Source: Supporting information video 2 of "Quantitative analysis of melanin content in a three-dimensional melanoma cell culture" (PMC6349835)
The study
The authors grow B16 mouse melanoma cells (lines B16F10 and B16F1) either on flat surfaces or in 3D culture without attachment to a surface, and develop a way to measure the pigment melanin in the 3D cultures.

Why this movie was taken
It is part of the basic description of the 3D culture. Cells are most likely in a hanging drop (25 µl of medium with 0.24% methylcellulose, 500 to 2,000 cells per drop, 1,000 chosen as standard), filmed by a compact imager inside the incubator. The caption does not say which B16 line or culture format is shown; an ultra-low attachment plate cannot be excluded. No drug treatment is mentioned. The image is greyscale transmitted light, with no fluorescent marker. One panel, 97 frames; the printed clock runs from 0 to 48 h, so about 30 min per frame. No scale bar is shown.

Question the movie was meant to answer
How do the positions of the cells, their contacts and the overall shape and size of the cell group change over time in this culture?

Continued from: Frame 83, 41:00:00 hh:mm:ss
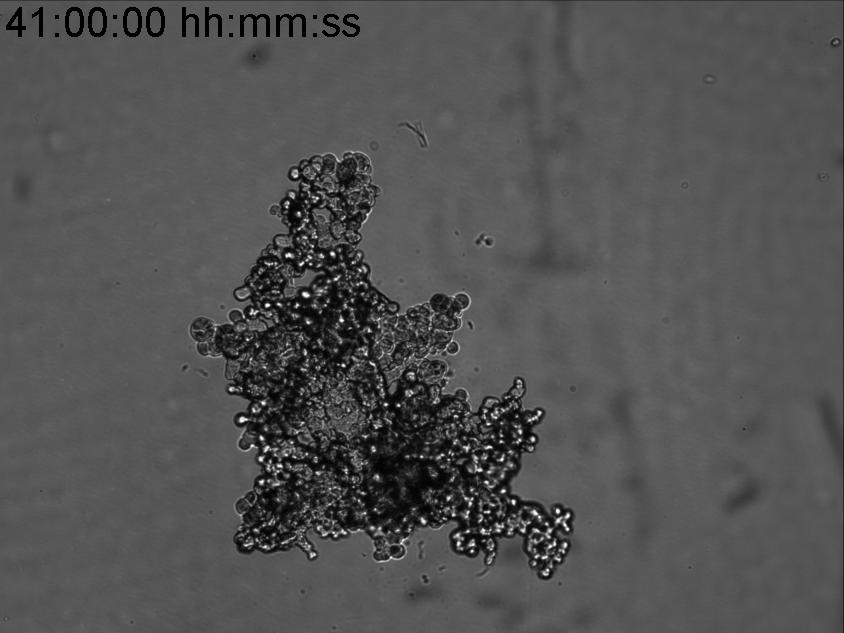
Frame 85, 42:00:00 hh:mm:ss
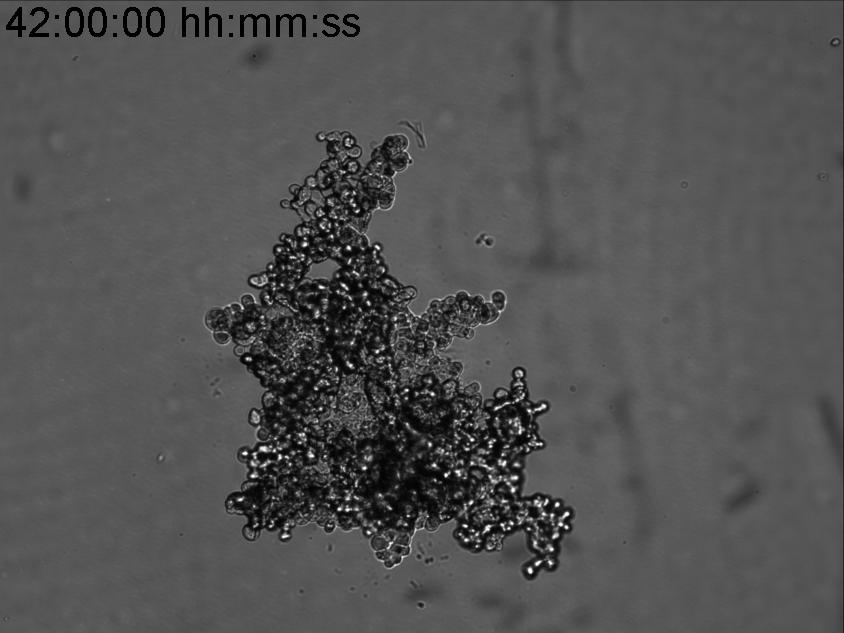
The melanoma group is drawing out its margins again, and the tower's rounded tip has come apart, so the merger I described at 40:30 was only temporary. By 41:30 the tip had split into two prongs, which were longer and farther apart by 42:00, one a beaded chain and the other a paler clump. Weak contacts yielding under tension could produce this, although a flap tilting in depth would look similar. The hole lower in the tower widened as well.

The projection between tower and arm changed from a broad sheet into a narrow finger reaching about two cell diameters farther out. Narrowing while lengthening suggests the same cells rearranging or turning edge-on, rather than proliferation.

The upper body leaned toward the arm side while the base and arm hardly followed, so the body sheared or twisted instead of drifting as one piece. The arm's tail thinned but stayed attached. The group is slightly longer and narrower, still not rounding.

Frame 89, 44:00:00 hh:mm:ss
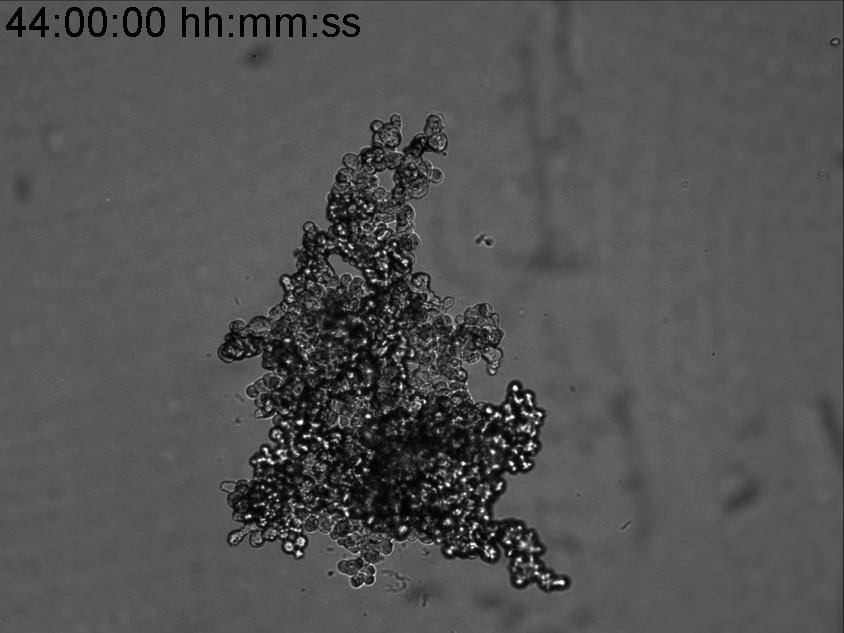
The melanoma group is gathering its side arm into a denser lobe while its other margins stay extended. The arm's branches and gaps at 42:00 had largely filled in by 43:30, leaving a compact upper lobe beside a broader dark base, while the drooping tail became a narrow, outstretched chain. New contacts and actomyosin tension could gather these cells, although overlap during tilting would look similar. The pale patch in the body also shrank, consistent with cells moving over or into that thin region.

The finger between tower and arm curled down and nearly met the arm's tip by 42:30 to 43:00, but a gap reopened by 43:30; closeness again did not become fusion. The tower leaned further toward the arm side as the lower projection moved the opposite way, so turning or shear continues, perhaps driven by flow.

Some margin cells now extend outward with free ends, which favours protrusion or blebbing over stretching between neighbours. The group is slightly longer, still not rounding.

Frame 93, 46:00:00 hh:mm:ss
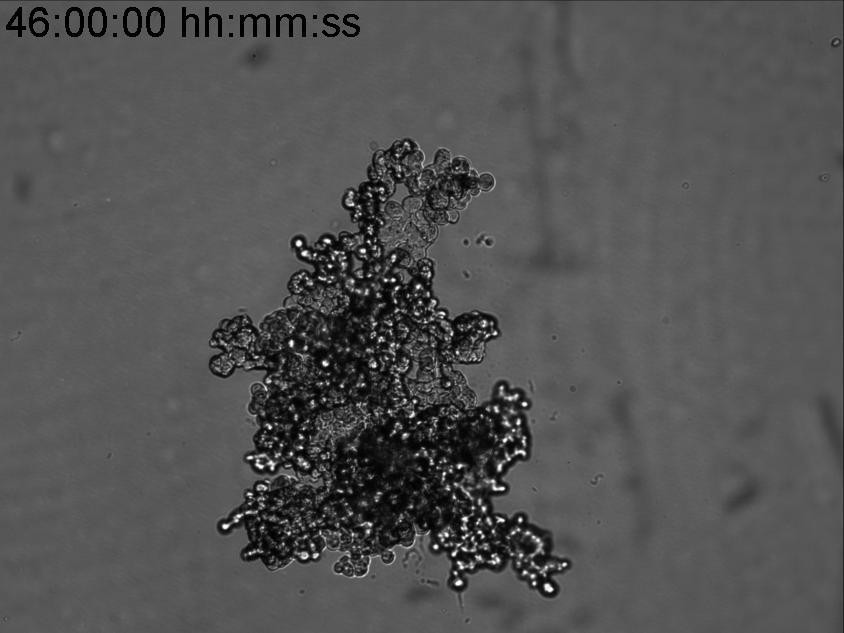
The melanoma group is bending and tilting in depth, drawing in some branches while thinning across its body. By 44:30 the tower's two prongs had come together, and by 45:00 they formed a narrow column edged by a pale sheet; at 46:00 its tip bent over toward the arm side, still spread out beyond a slim neck. The hole at the tower's base disappeared as cells there turned bright-centred, which fits a shift in focal depth and so turning or overlap as well as closure.

The finger between tower and arm drew into a compact knob, perhaps by adhesion and actomyosin tension. Meanwhile a pale patch in the mid-body grew from 44:30, and by 46:00 a cleft cut in from the opposite flank toward it, partly separating the lower lobe. Cells are probably leaving this strip for thicker neighbours, making a new hinge.

The arm's tail branched around a small gap. The free-ended margin cells were no longer distinct by 45:00, so whether they protruded actively remains uncertain. The group is marginally shorter, not rounder.

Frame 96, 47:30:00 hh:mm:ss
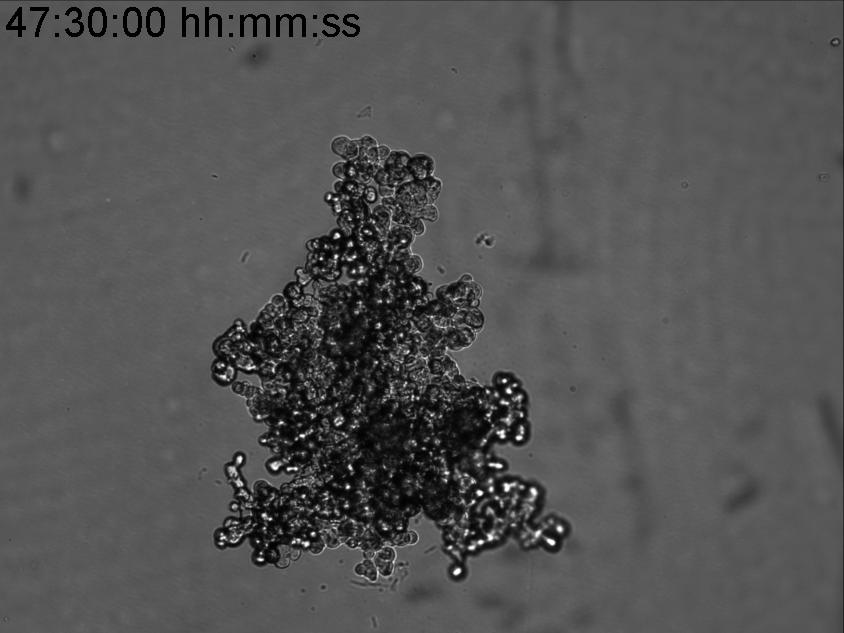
The melanoma group is bridging the weak strip across its middle, so the cleft I described at 46:00 did not go on to separate the lower lobe. By 46:30 cells had narrowed it to a small gap, and at 47:00 a pale sheet spanned its inner end; only a notch remains at 47:30. The pale mid-body patch also became covered. New contacts under actomyosin tension could secure this bridge, although overlapping layers would look similar.

Turning in depth continues at the margins. By 47:00 the bent tower had swung away from the arm into a broad, upright column, and the compact knob had opened into a pale lobe of separate cells, so its compaction was probably partly tilt. The arm's tail blurred and foreshortened at 47:00, then returned to focus as a raised, looped lobe, still attached. A short chain now stands out from the lower lobe. Overall size has hardly changed: near 48 h, the cells form a cohesive but irregular aggregate, not a rounded spheroid.

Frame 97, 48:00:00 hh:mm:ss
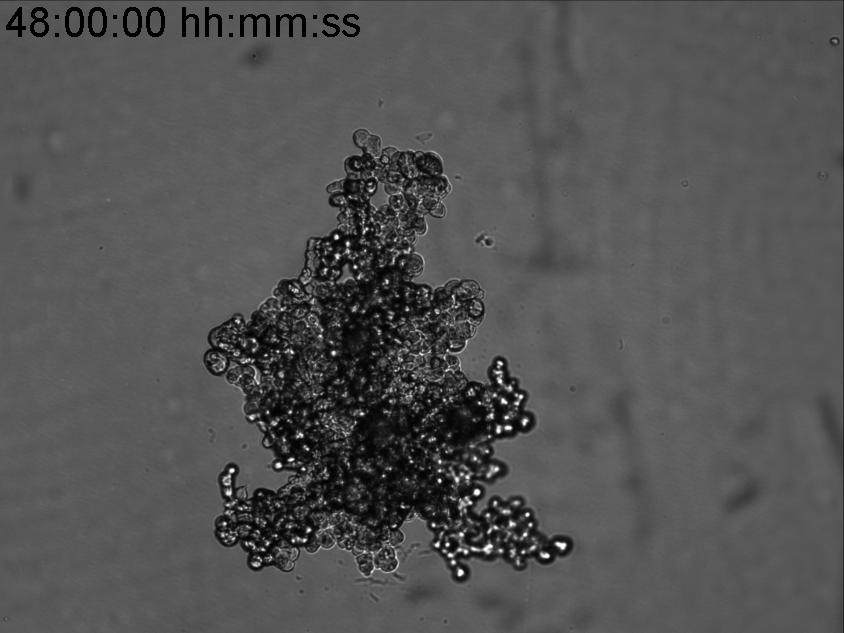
The melanoma group ends the movie still flexing at its margins around a connected body. The arm's tail sagged from a raised loop into a flatter branched lobe, still attached, while the prong above it narrowed and rose; opposite movements on neighbouring branches suggest local bending or tilt rather than one turn of the whole group. A small gap opened in the tower below a protruding pair of cells. The bridge across the middle persists, supporting a real link, although overlap remains possible.

Over 48 h the group passed through gathering, contraction to its smallest footprint at about 9 h, and then enlargement to about 2.4 times that area, with repeated folding but no lasting rounding. It also became darker against the medium, whereas unfolding alone should have made it paler, so cell growth and division probably added material. Cell number, thickness and melanin cannot be separated in this light, which is why pigment needs its own measurement.

In other work, B16F10 drops with methylcellulose were still irregular at 3 days and regular at 7 (PMC8835769), and B16F10 spheroids without fibroblasts stayed grape-like with poor cell contact (PMC12597809). Weak or uneven adhesion and tension probably keep this group irregular; flow may disturb its margins.

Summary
B16 melanoma cells without a surface to spread on can anchor only to one another. Here, settling or flow probably brought them together, and cell–cell adhesion then held them. At 0 h they were round and separate around a loose heap; by 2 h almost no singles remained. The sheet then opened gaps, bunched into thicker lobes and contracted, probably through cadherin contacts under actomyosin tension, to its smallest footprint at about 9 h, roughly half that at 1 h. From then on it enlarged, reaching about 2.4 times that area by 48 h while darkening against the medium. Its shape kept changing: a lobe swung out by 18 h and folded back by 20 h, a bridge to the side arm parted by 29 h, the arm swung out at 34 h and rejoined by 36 h, and a cleft at 46 h was bridged by 47:30. Body-wide turns that reversed within an hour (36:30–37:30) suggest flow or rebalancing as well as cell tension. At 48 h the cells formed one connected, branched aggregate with a thick core, but not a spheroid.

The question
The movie answers this partly. Positions are clear: scattered cells gathered within about 2 h, and the group then stayed connected while its lobes moved. Contacts held loads, but some parted and re-formed (29, 34, 36, 46–47:30 h). Shape went from loose heap to squat mass (20 h) to branched aggregate (36:30, 42, 48 h), with no lasting rounding. Size fell, then rose: the footprint halved from 1 to 9 h, then grew to about 2.4 times its minimum; after 20 h length rose by about two thirds and width by about a quarter. The companion movie from the same study shows a similar course, with a minimum near 9:30, about fourfold enlargement and no rounding, so this is probably not one odd aggregate. Thickness, volume, cell number and the molecules at contacts cannot be read from one transmitted-light view, and the culture format is uncertain.

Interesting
1. The group enlarged from about 9 h while becoming darker. Unfolding or tilt can add area, and slight paling at 12–16 h suggests that it did then, but alone it should leave the group paler. Cell growth and division are therefore the simplest explanation for the later rise, and a lone cell beside the group almost certainly divided at 9:30. More thickness, focus or melanin could add to the darkening. Confidence is high for the enlargement, moderate for proliferation. Test: count nuclei in 3D with a nuclear reporter, add EdU, and compare division-blocked cells.

2. Lobes repeatedly opened and closed at thin strips instead of rounding up. This may be a matter of time: B16F10 drops with methylcellulose were irregular at 3 days and regular at 7 (PMC8835769). It may also reflect weak contacts: B16F10 spheroids without fibroblasts were grape-like and lacked compactness (PMC12597809). Flow may disturb weak links too. Confidence is high for the reversals, low for the cause. Test: track beads to measure flow, image cadherin and myosin, and use calcium removal or blebbistatin.

3. Some margin cells at 20–48 h reach about one and a half to two times the diameter of the starting cells, although many do not, and some at 36:30 are oval or club-shaped. This could reflect growth, pre-division rounding, polyploidy, swelling, blebbing or stretching; focus may exaggerate size. Confidence is low to moderate. Test: membrane and DNA labels, a viability dye and confocal time-lapse.

